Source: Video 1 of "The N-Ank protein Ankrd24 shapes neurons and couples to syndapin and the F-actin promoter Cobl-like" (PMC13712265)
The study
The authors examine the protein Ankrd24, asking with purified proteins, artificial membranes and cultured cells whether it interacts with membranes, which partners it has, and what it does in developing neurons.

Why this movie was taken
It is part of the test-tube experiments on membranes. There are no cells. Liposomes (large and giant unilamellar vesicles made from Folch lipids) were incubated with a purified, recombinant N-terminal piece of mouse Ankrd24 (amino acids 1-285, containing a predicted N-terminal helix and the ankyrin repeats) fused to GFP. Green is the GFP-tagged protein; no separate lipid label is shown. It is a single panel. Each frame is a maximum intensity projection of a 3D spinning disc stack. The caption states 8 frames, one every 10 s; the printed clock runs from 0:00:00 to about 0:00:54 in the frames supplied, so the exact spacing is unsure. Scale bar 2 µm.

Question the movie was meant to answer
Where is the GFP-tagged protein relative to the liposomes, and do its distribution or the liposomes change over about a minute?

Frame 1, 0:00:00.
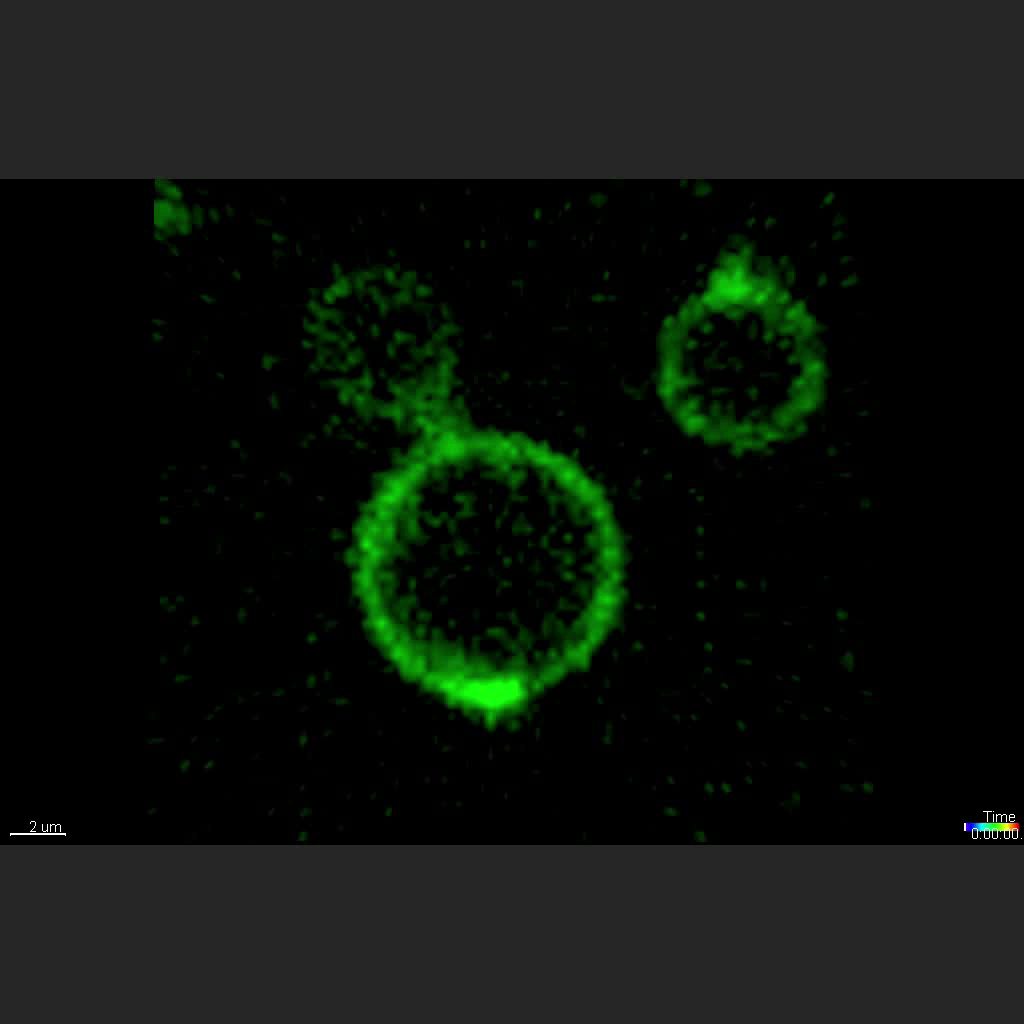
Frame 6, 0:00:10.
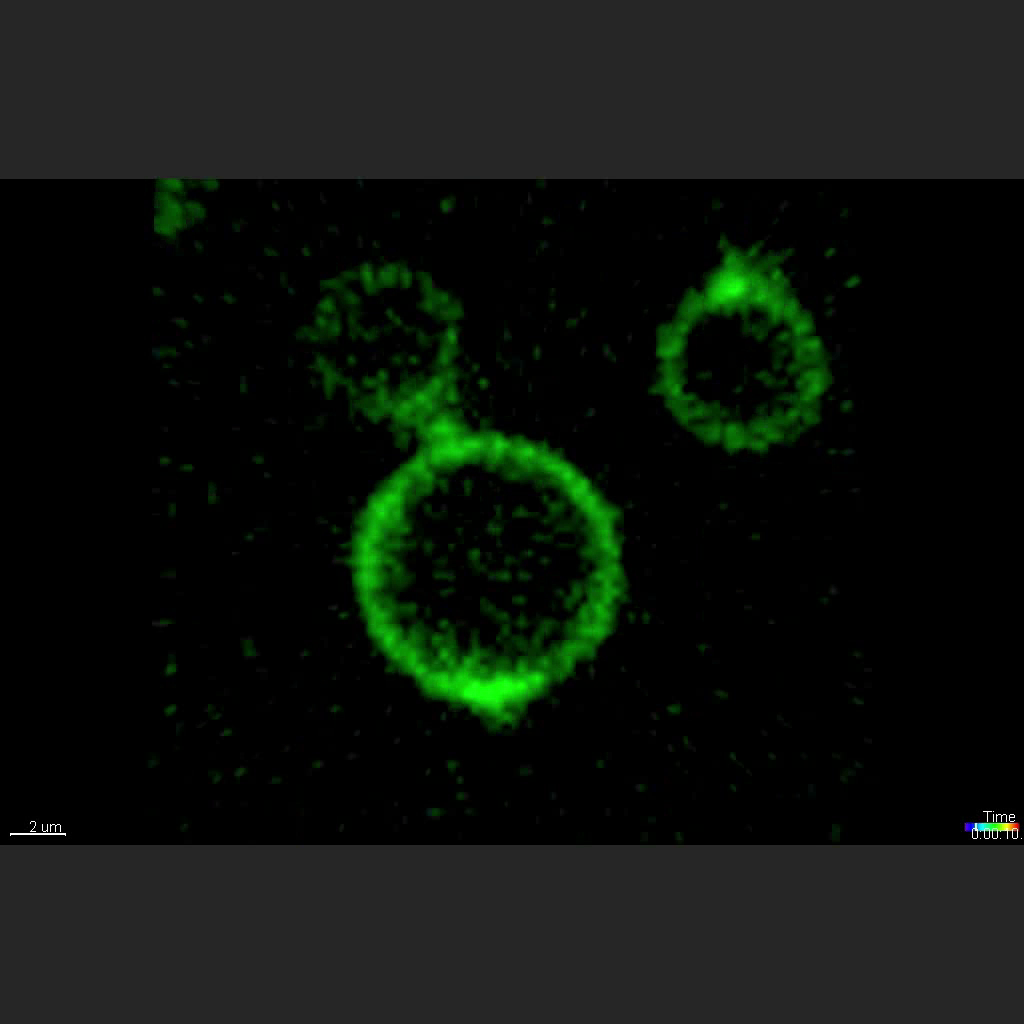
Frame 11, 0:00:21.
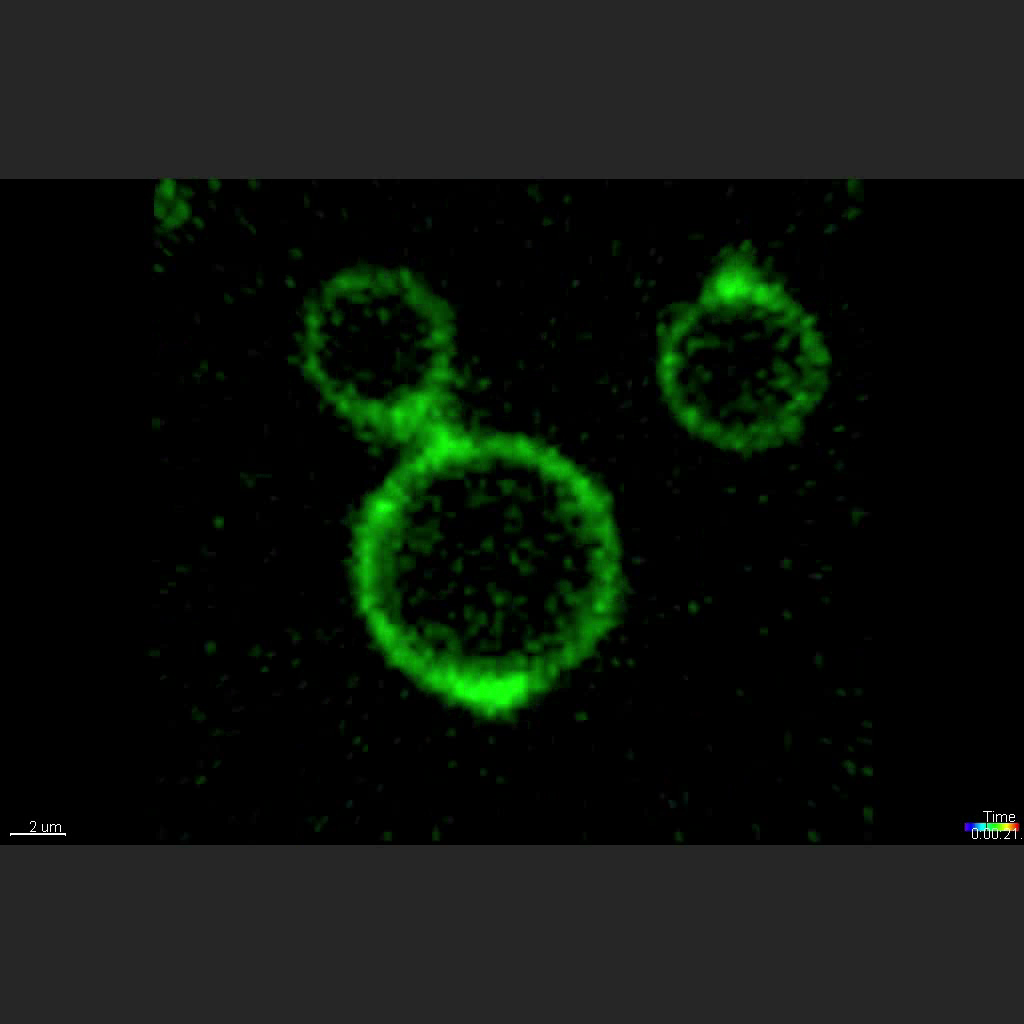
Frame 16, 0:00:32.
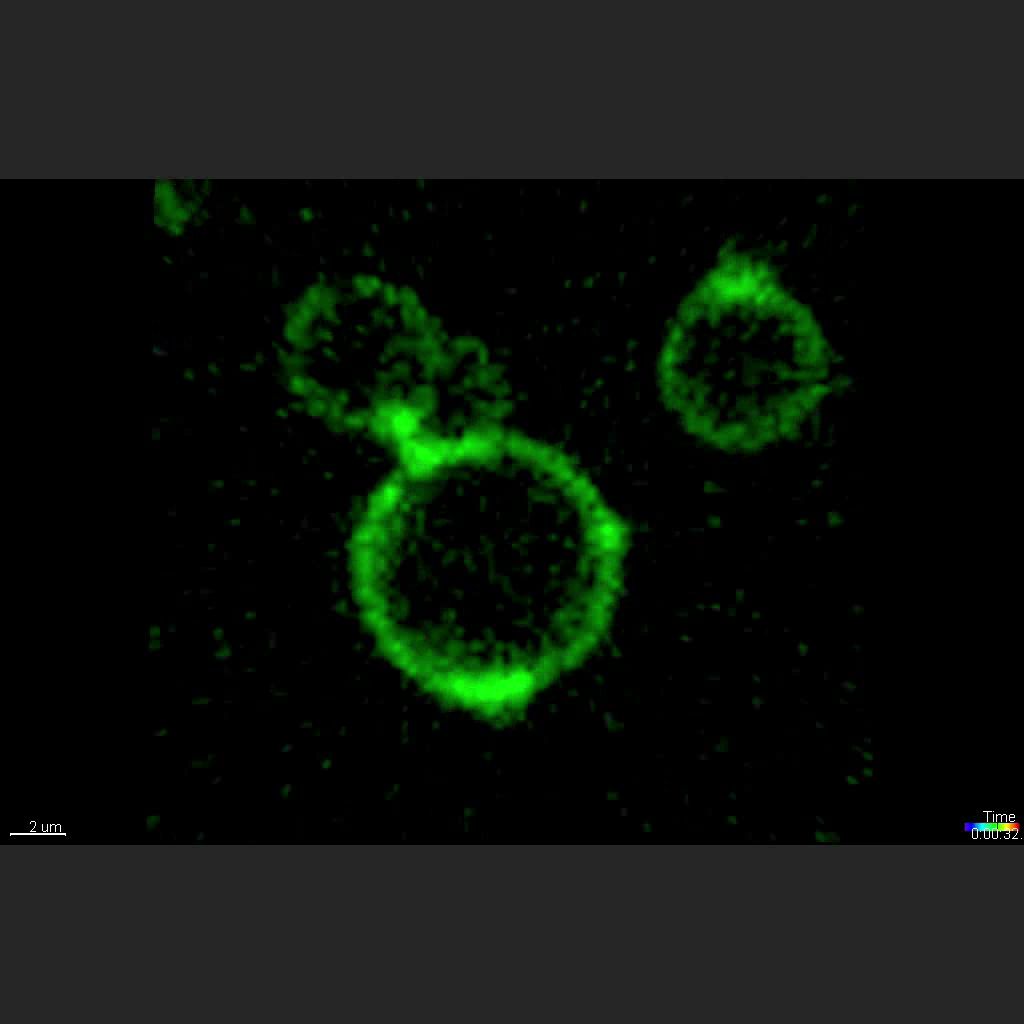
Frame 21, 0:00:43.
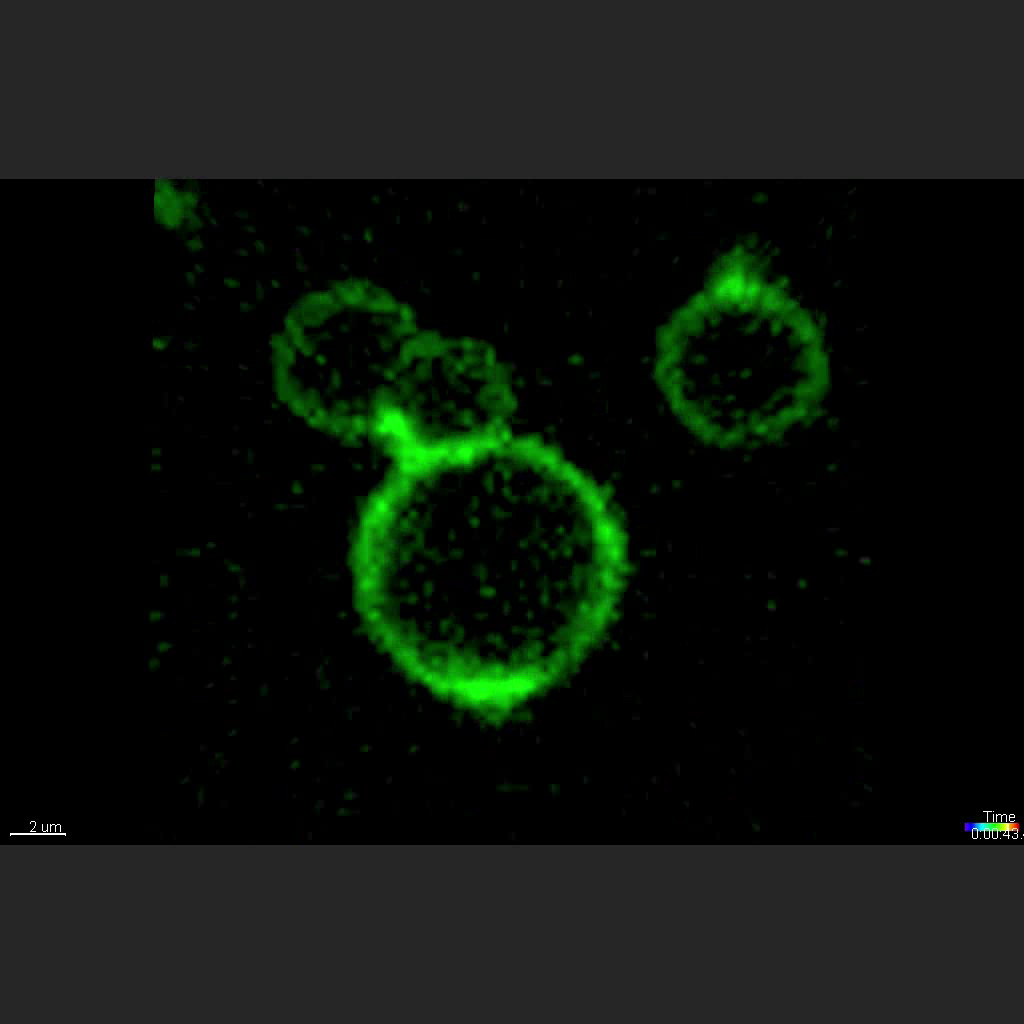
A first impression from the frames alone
The tethered vesicles are held apart across a GFP-filled gap instead of adhering flat. Seen: in the notes the centres are 8.9 µm apart at 21 and 32 s, while diameters of about 9 and 5 µm predict about 7 µm for touching spheres. This leaves a gap of roughly 2 µm, similar to the stalk-and-knob length, and the spacing is kept while the third vesicle swings. Any offset in depth would make the true gap larger. Inference: a micrometre-scale structure, most simply a coated membrane tubule or a tiny intermediate liposome, links them. A single layer of this protein piece bridging two membranes could not span that distance.

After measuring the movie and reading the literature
Two coated vesicles linked across a small gap
In one pair of round artificial vesicles, a gap of about two micrometres stays open for almost a minute and is crossed by a bright link whose make-up, lump or drawn-out membrane neck, this movie cannot tell.

What cannot be tested comes first. This movie has no lipid label, no depth data and no matched liposomes without the protein, so neither the make-up of the link nor any role of Ankrd24 can be established. Everything below rests on one vesicle pair and six distinct time points.

The spacing is real in projection. Circle fits leave 2.0-2.3 µm between the rims of the large and third vesicles at 6 of 6 time points, or 1.2-1.7 µm between their blurred outer edges. The first reader's 8.9 µm at 21 and 32 s is right. On synthetic rings with zero gap the same method never reads more than 0.13 µm, and in the movie it reports contact or overlap for the fourth vesicle (3 of 3 times). The third vesicle swings about 9° while the gap shrinks by only about 0.3 µm.

Two parts of the observation are narrower than written. The gap is not filled: a continuous but localised link crosses it, well above background at 6 of 6 times. And at 0-10 s the third vesicle is not a clean sphere; its edge funnels toward the large one, which was one of the reader's own refuting conditions. Nor are coated vesicles generally held apart, since the fourth touches both neighbours in projection.

What is the link? That a nanometre-thick protein layer cannot reach across is sound inference. I still slightly prefer a lump of coated lipid or clustered small liposomes (about 45%), because small liposomes are expected, the paper describes unresolved accumulations, and two caps without partners are visible. But the direct test went mostly against it: a cap would span the gap in 5 of 12 comparisons at the loosest threshold and 0 of 12 at each stricter one, and the link is brighter than the caps at the same height. A drawn-out neck, pear-shaped vesicle or tubule is therefore a strong rival (about 35%). A wedged vesicle at another depth is possible (about 12%).

The source paper reports the accumulations and a newly appearing liposome, not a gap or link, in the passages read; the authors told reviewers that light microscopy cannot resolve the sculpting. The Fig. 3 image was not available. Protein-free giant vesicles attached to unresolved vesicle masses and funnel-to-tube membrane connections are both known. What remains is a single, ordinary-looking example whose cause is open; low interest.

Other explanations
1. Drawn-out membrane neck, pear-shaped third vesicle or short tubule, about 35%. For: converging walls at 0-10 s; spacing kept during the swing; caps alone are mostly too short. Against: compact bright knob from 32 s; narrowest width slightly above the large rim's, though blur means a thin tubule is neither shown nor excluded. Untested: lipid dye, bleaching, pulling.

2. Another vesicle at a different depth wedged in the gap, possibly the fourth one before it is seen, about 12%. For: an extra right-hand wall near x = 440 before 32 s; the fourth vesicle then touches both. Against: spacing barely changes on its arrival; the brightest link lies to its left. Untested: 3D stack.

3. Other, including pure protein aggregate or material overlapping only in projection, about 8%. Against projection: link present at 6 of 6 times while the vesicle moves. A depth offset can only enlarge the true centre distance. Protein aggregate cannot be tested without a lipid label.

4. Fit error hiding contact: rejected for the round outlines at 21-54 s (synthetic zero gap never reads above 0.13 µm); not rejected for the funnel-shaped outline at 0-10 s.

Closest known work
PMC12473096 (opened, passages): nearest for the lump. Tear-drop or spherical giant vesicles tethered to masses of individually invisible small vesicles, in protein-free lipid/saponin formulations. Same: giant vesicles joined to unresolved vesicle masses. Differs: lipids, no membrane-binding protein, size.

PMC6510758 (opened, passages): nearest for the neck. A giant bilayer pulled by a pipette forms a catenoidal (funnel-like) connection that collapses into a nanotube, without a protein being needed. Same: funnel and tube between membranes. Differs: pulled by force, lipid-labelled.

PMC13329846 (opened, passages): giant vesicle/liposome tethering assay; warns of false positives from non-specific aggregation in clustering assays. Differs: engineered tethers, two labelled membranes.

PMC13712265 (source, opened): same vesicles; accumulations and a newly appearing liposome, no spacing or link.

Left as new: only that one such link, coated by Ankrd24 1-285-GFP, keeps a roughly constant projected gap in one pair over 54 s.

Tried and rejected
My first comparison of cap heights with the gap mixed a height measured from the rim peak with an edge-to-edge gap, and made the caps look tall enough. The matched test shows 5/12, 0/12 and 0/12 spanning at thresholds 30, 60 and 90, so that argument is withdrawn and the lump reading lowered from 60% to 45%. The third vesicle's half-width falls to zero at the higher thresholds because its rim is dim, so those thresholds are harsh. That vesicles in this preparation are generally held apart: not supported, the fourth vesicle touches both neighbours in projection (3 of 3 times). Bridge as noise: rejected. Fit bias as cause of the gap: rejected by synthetic rings for round outlines. Searches on N-Ank proteins and on amphipathic-helix necks gave no closer paper.

